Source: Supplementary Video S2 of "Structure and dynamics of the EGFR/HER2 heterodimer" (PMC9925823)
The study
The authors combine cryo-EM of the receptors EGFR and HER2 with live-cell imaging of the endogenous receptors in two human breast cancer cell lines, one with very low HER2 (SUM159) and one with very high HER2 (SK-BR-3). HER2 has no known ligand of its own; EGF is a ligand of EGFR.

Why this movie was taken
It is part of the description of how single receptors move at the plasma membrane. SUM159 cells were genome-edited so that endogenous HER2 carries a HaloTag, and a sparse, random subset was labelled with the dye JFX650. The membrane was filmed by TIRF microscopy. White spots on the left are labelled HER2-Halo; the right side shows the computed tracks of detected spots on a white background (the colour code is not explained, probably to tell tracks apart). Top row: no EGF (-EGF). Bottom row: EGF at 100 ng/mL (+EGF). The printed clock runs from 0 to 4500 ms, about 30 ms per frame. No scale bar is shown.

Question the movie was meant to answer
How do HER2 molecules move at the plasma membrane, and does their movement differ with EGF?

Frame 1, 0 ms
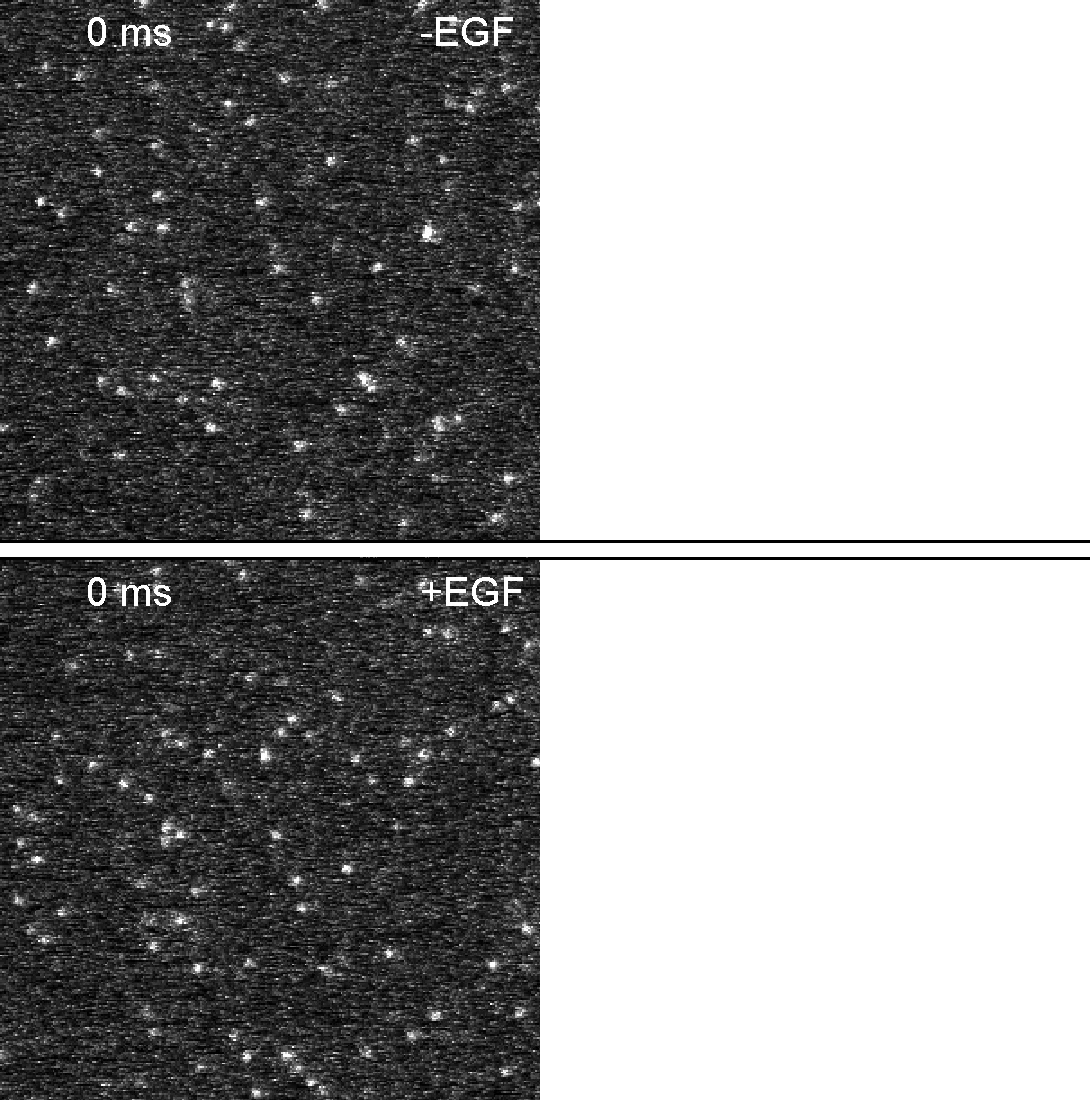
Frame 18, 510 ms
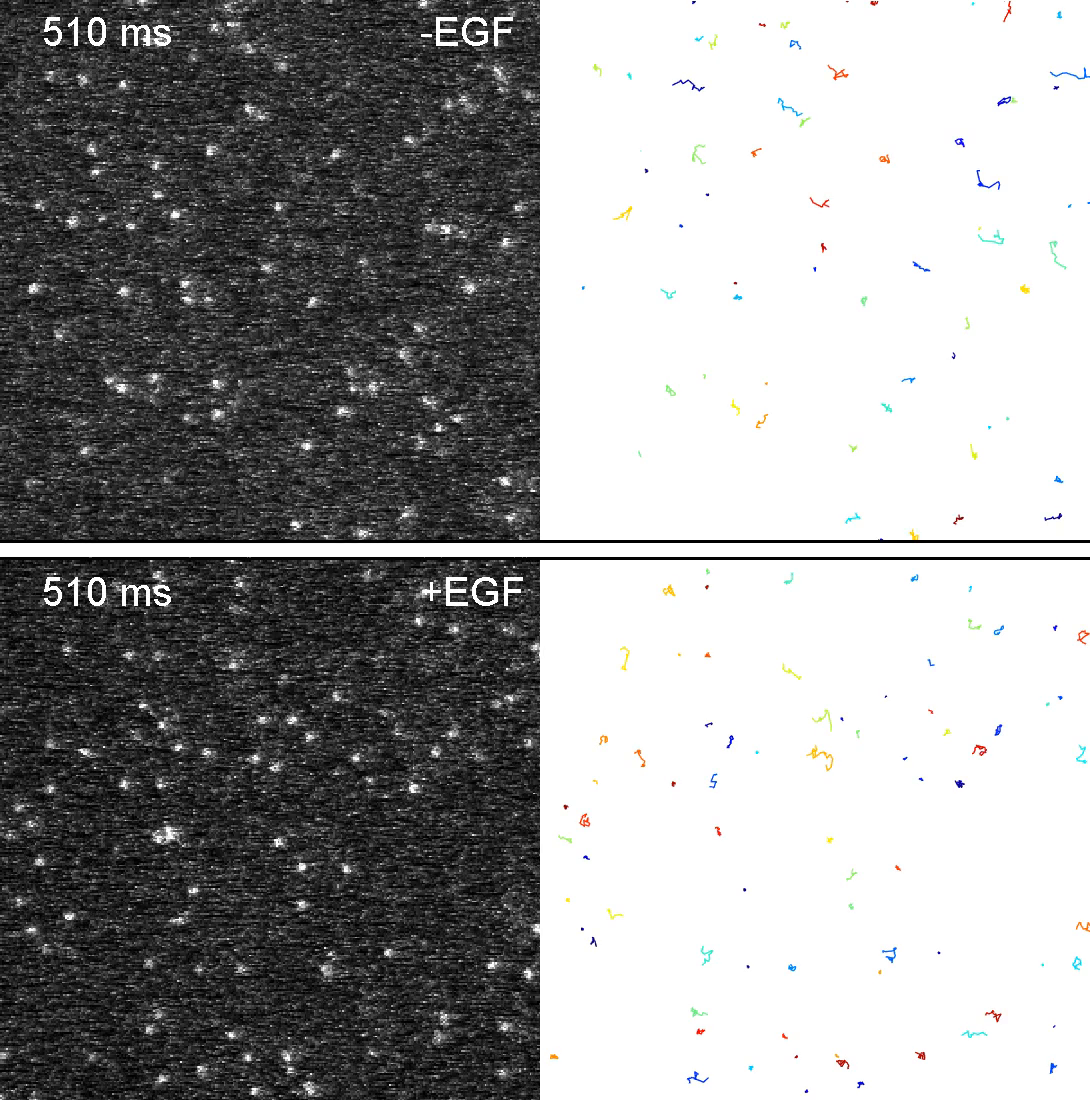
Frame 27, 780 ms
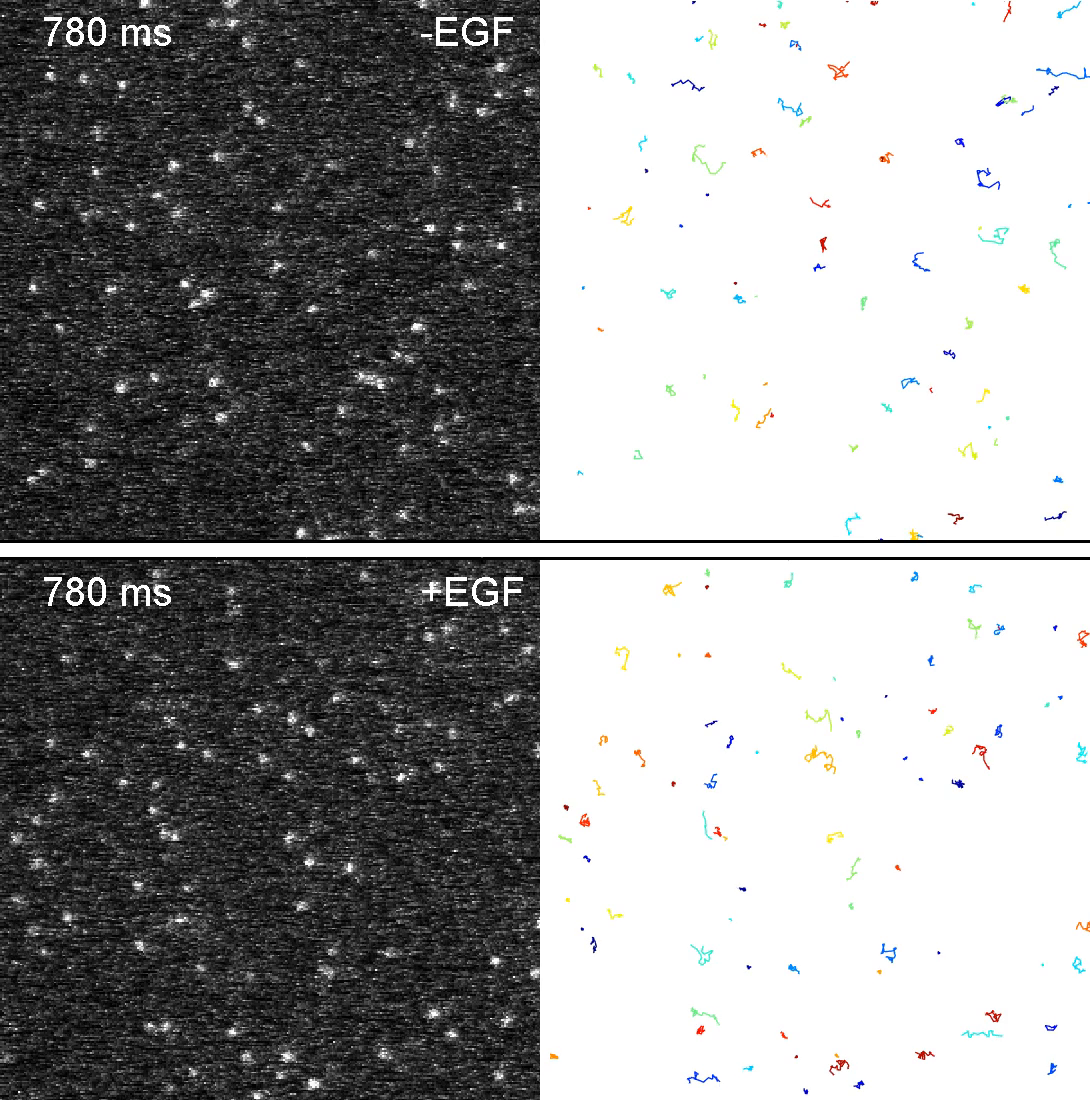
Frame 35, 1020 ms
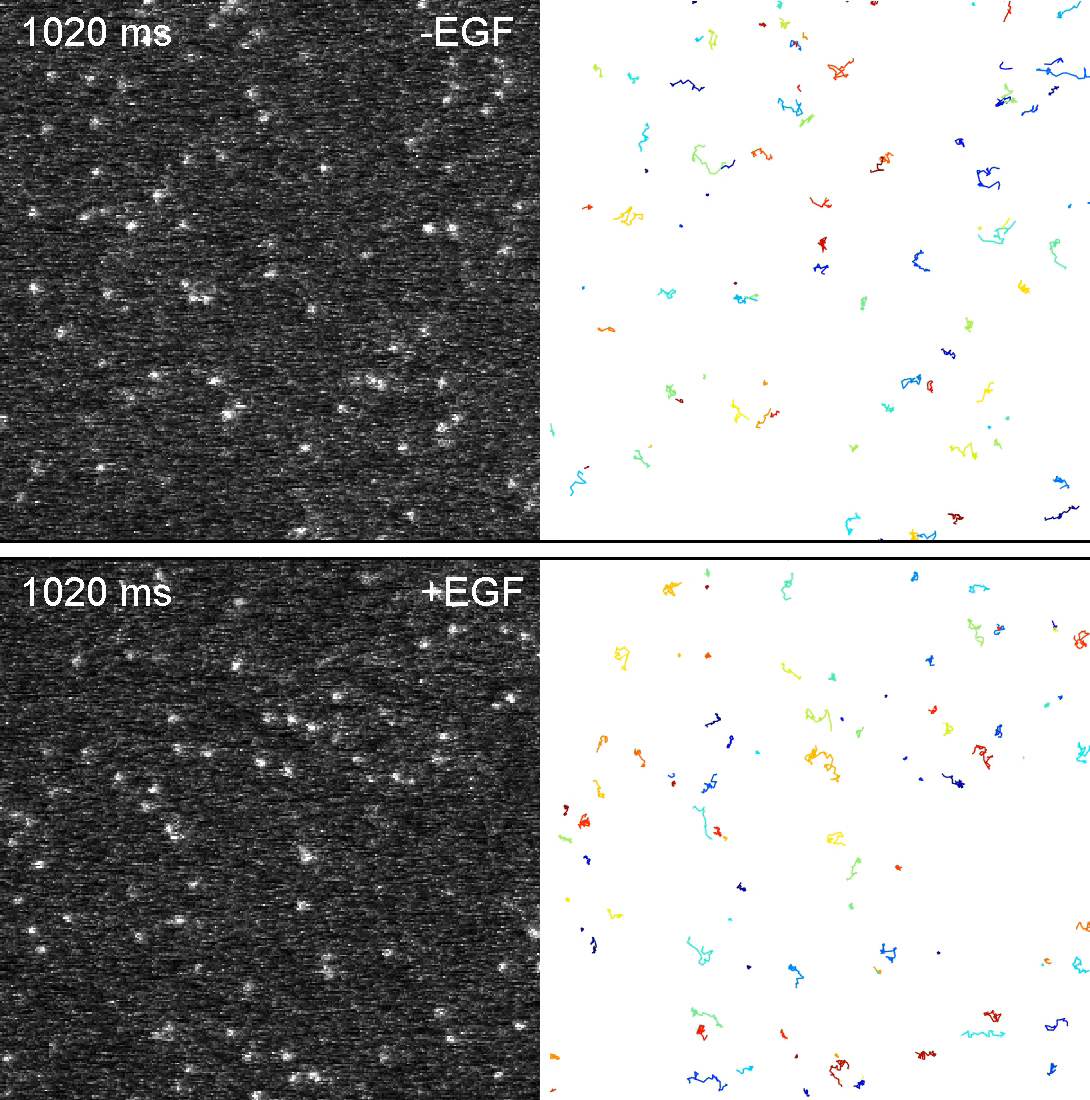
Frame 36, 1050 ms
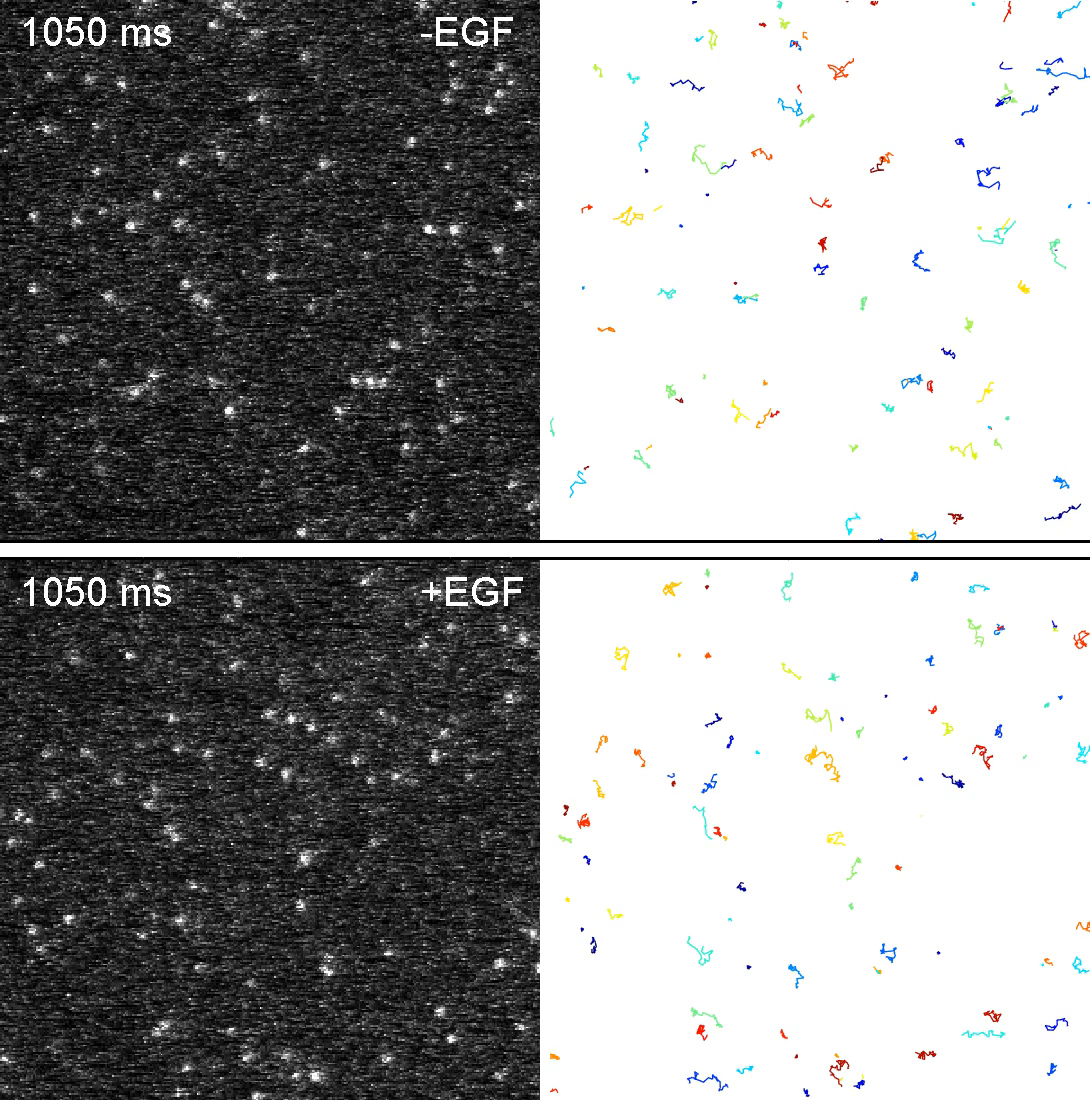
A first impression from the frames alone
The most striking ligand-free HER2 contacts recur at one small membrane site. Seen: the bright spot that splits soon after 0 ms, the close pair of about 1050-2370 ms, the three-receptor merger at 2820-2940 ms, a bright spot at 3330-3480 ms and the merger at 4080-4440 ms all lie within a few spot widths of each other. Through much of the first half one receptor stays almost fixed while neighbours come and go. The notes judged each contact separately against chance overlap, but repeated contacts at one place need a different test. Established: coated pits, actin corrals and adaptor clusters can retain receptors. Inference: a local trap or one anchored HER2 may act as a meeting point without EGF. A slow receptor that mobile neighbours happen to pass could give the same picture, and identities are lost at each merger.

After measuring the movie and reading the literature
Repeated HER2 meetings mostly explained by chance
In one cell without EGF, labelled HER2 receptors overlap several times around one slow receptor, but in 41 of 88 simulated fields of receptors that ignore each other the busiest place was at least as busy; only a narrower test (3 of 52) leaves room for something more.

HER2 receptors wander over the membrane, and some are nearly still. Does one small place in this EGF-free cell bring them together more than chance would?

What is missing comes first. No non-interacting protein, clathrin or actin label was filmed at this site, and bleaching steps cannot be counted there. A cause therefore cannot be tested; only the rate of recurrence can.

Four of the five named contacts are there. Bright overlaps at frames 1-2, 95-99, 111-118 and 137-149 lie within about 0.3 um, carrying roughly two single-spot units of light or more. The fifth, the 'close pair' of 1050-2370 ms, is not a contact: the linked companion stays about 1.2 um away. The fixed spot holds its position to about 37 nm early on, then the bright position shifts by about 0.3 um. The same few molecules linger, so the contacts are not independent.

I then simulated receptors that ignore each other and passed them through the same detector. The busiest place in the real field has 60 contact frames. At least 60 occurred in 41 of 88 simulated fields containing slow receptors and in 2 of 9 with only mobile ones. By this measure the site is ordinary. A narrower test is less comfortable: seven separate bright episodes within 0.35 um, reached in only 3 of 52 simulated fields, all three with confined receptors. Three of the seven occur while the linked companion is about 1.2 um away, and may be flickers of one spot, but the test leaves room for a local effect.

Slow receptors in general do not gather neighbours: 26 in this field have 0.64 nearby spots against 0.69 at random places. Yet this site is in the most crowded 4.3% of its field.

Among seven other panels, two match the 60 contact frames, four match the ten episodes and three match the seven bright episodes. They include EGFR and EGF-treated cells, so equally busy places are not confined to ligand-free HER2.

The paper shows this field in Fig. 5a and plots immobile and confined HER2 in Fig. 5b, but I found no analysis of HER2-HER2 meeting places. The nearest paper I opened shows ligand-independent clustering of immobile EGFR in coated pits; it does not show HER2.

My conclusion: roughly chance-rate encounters around a slow receptor (about 75%), shared confinement of these few molecules (about 20%), or a true anchor or trap (about 5%). The recurrence is seen at one site in one cell; a meeting point beyond chance is not shown.

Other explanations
1. Shared confinement of these few molecules in a region of about 2 um (about 20%). For: companions linger for 4.5 s; patch-like areas elsewhere in the mean image; the narrow test was reached only in runs with confinement (3 of 25 against 0 of 27; checks, a difference too small to decide). Against: contact frames are no higher in runs with confinement than without. Boundary not seen; actin not labelled.

2. Anchored HER2 acting as a binding partner or trap (about 5%). For: immobile to about 37 nm early on; 7 bright episodes at one place. Against: linked companion 1.2 um away for f36-80; 26 slow spots without excess neighbours; neighbours often resolvable at 0.45-0.6 um. Population bleaching (about 80% one-step, 18% two-step, n = 15 cells) does not test this site.

3. Coated pit holding the fixed spot: untested. The paper finds no HER2 enrichment at clathrin structures on EGF addition, in SK-BR-3, not in unstimulated SUM159. It would not explain a 2 um region.

4. Artefact: drift excluded; no duplicated frames. Clipping biases flux downward. A brighter single spot crossing the threshold probably adds episodes at this site.

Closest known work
Nearest opened: PMC4648588 (passages). EGFR switches between free, confined and immobile states; immobile receptors cluster in clathrin-coated pits; clustering needs phosphorylation but not ligand; density around immobile particles was tested with a Ripley-type K function. Same: the idea of neighbours around a slow receptor without ligand. Differs: EGFR, two colours, many cells, clathrin marked; low aggregation in unstimulated cells. It does not show HER2.

PMC4981600 (passages): stochastic model in which shared domains raise ErbB2/ErbB3 encounters. Same: co-confinement as a cause. Differs: theory, two species.

PMC10170156 (passages): unliganded EGFR confined by tetraspanin domains. Differs: EGFR, no repeated contacts.

Not opened: PMC3210321 (ErbB1 co-confinement; unavailable); PMC8217238 (HER2 immobilised by binders, abstract); PMC7018998 (ErbB3/ErbB2 associations, abstract).

Left as new: only that one ligand-free HER2 site shows four overlaps within 0.3 um in 4.5 s, which is not shown to exceed chance.

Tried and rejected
1. Shifting and rotating measured tracks: median busiest place 86 frames, above the real 58, but counts overlaps a microscope would merge; unfair to the real data, not used.
2. Early rendered simulations made too many bright spots (290-834 on average against 11-107 real); totals not used. Final ones take the brightest 1.04% of detections in both real and simulated data.
3. Blinking, missing from my first report, has now been added (1% chance per frame of going dark, assumed); contact-frame results hardly changed.
4. My first report compared the site's 9 episodes with simulated maxima; the fair comparison is the panel maximum of 10, now given.
5. My first report called the finding 'already known' and said 7 of 7 panels were similar. No opened paper shows this HER2 pattern, and only 2 of 7 panels reach 60 frames; both corrected.
6. Copy number over the region (about 4 throughout) exceeds the two or three spots detected and depends on background; it does not support my reading and was not used as evidence.
7. Bleaching steps could not be counted: 4.5 s, clipping, mergers.

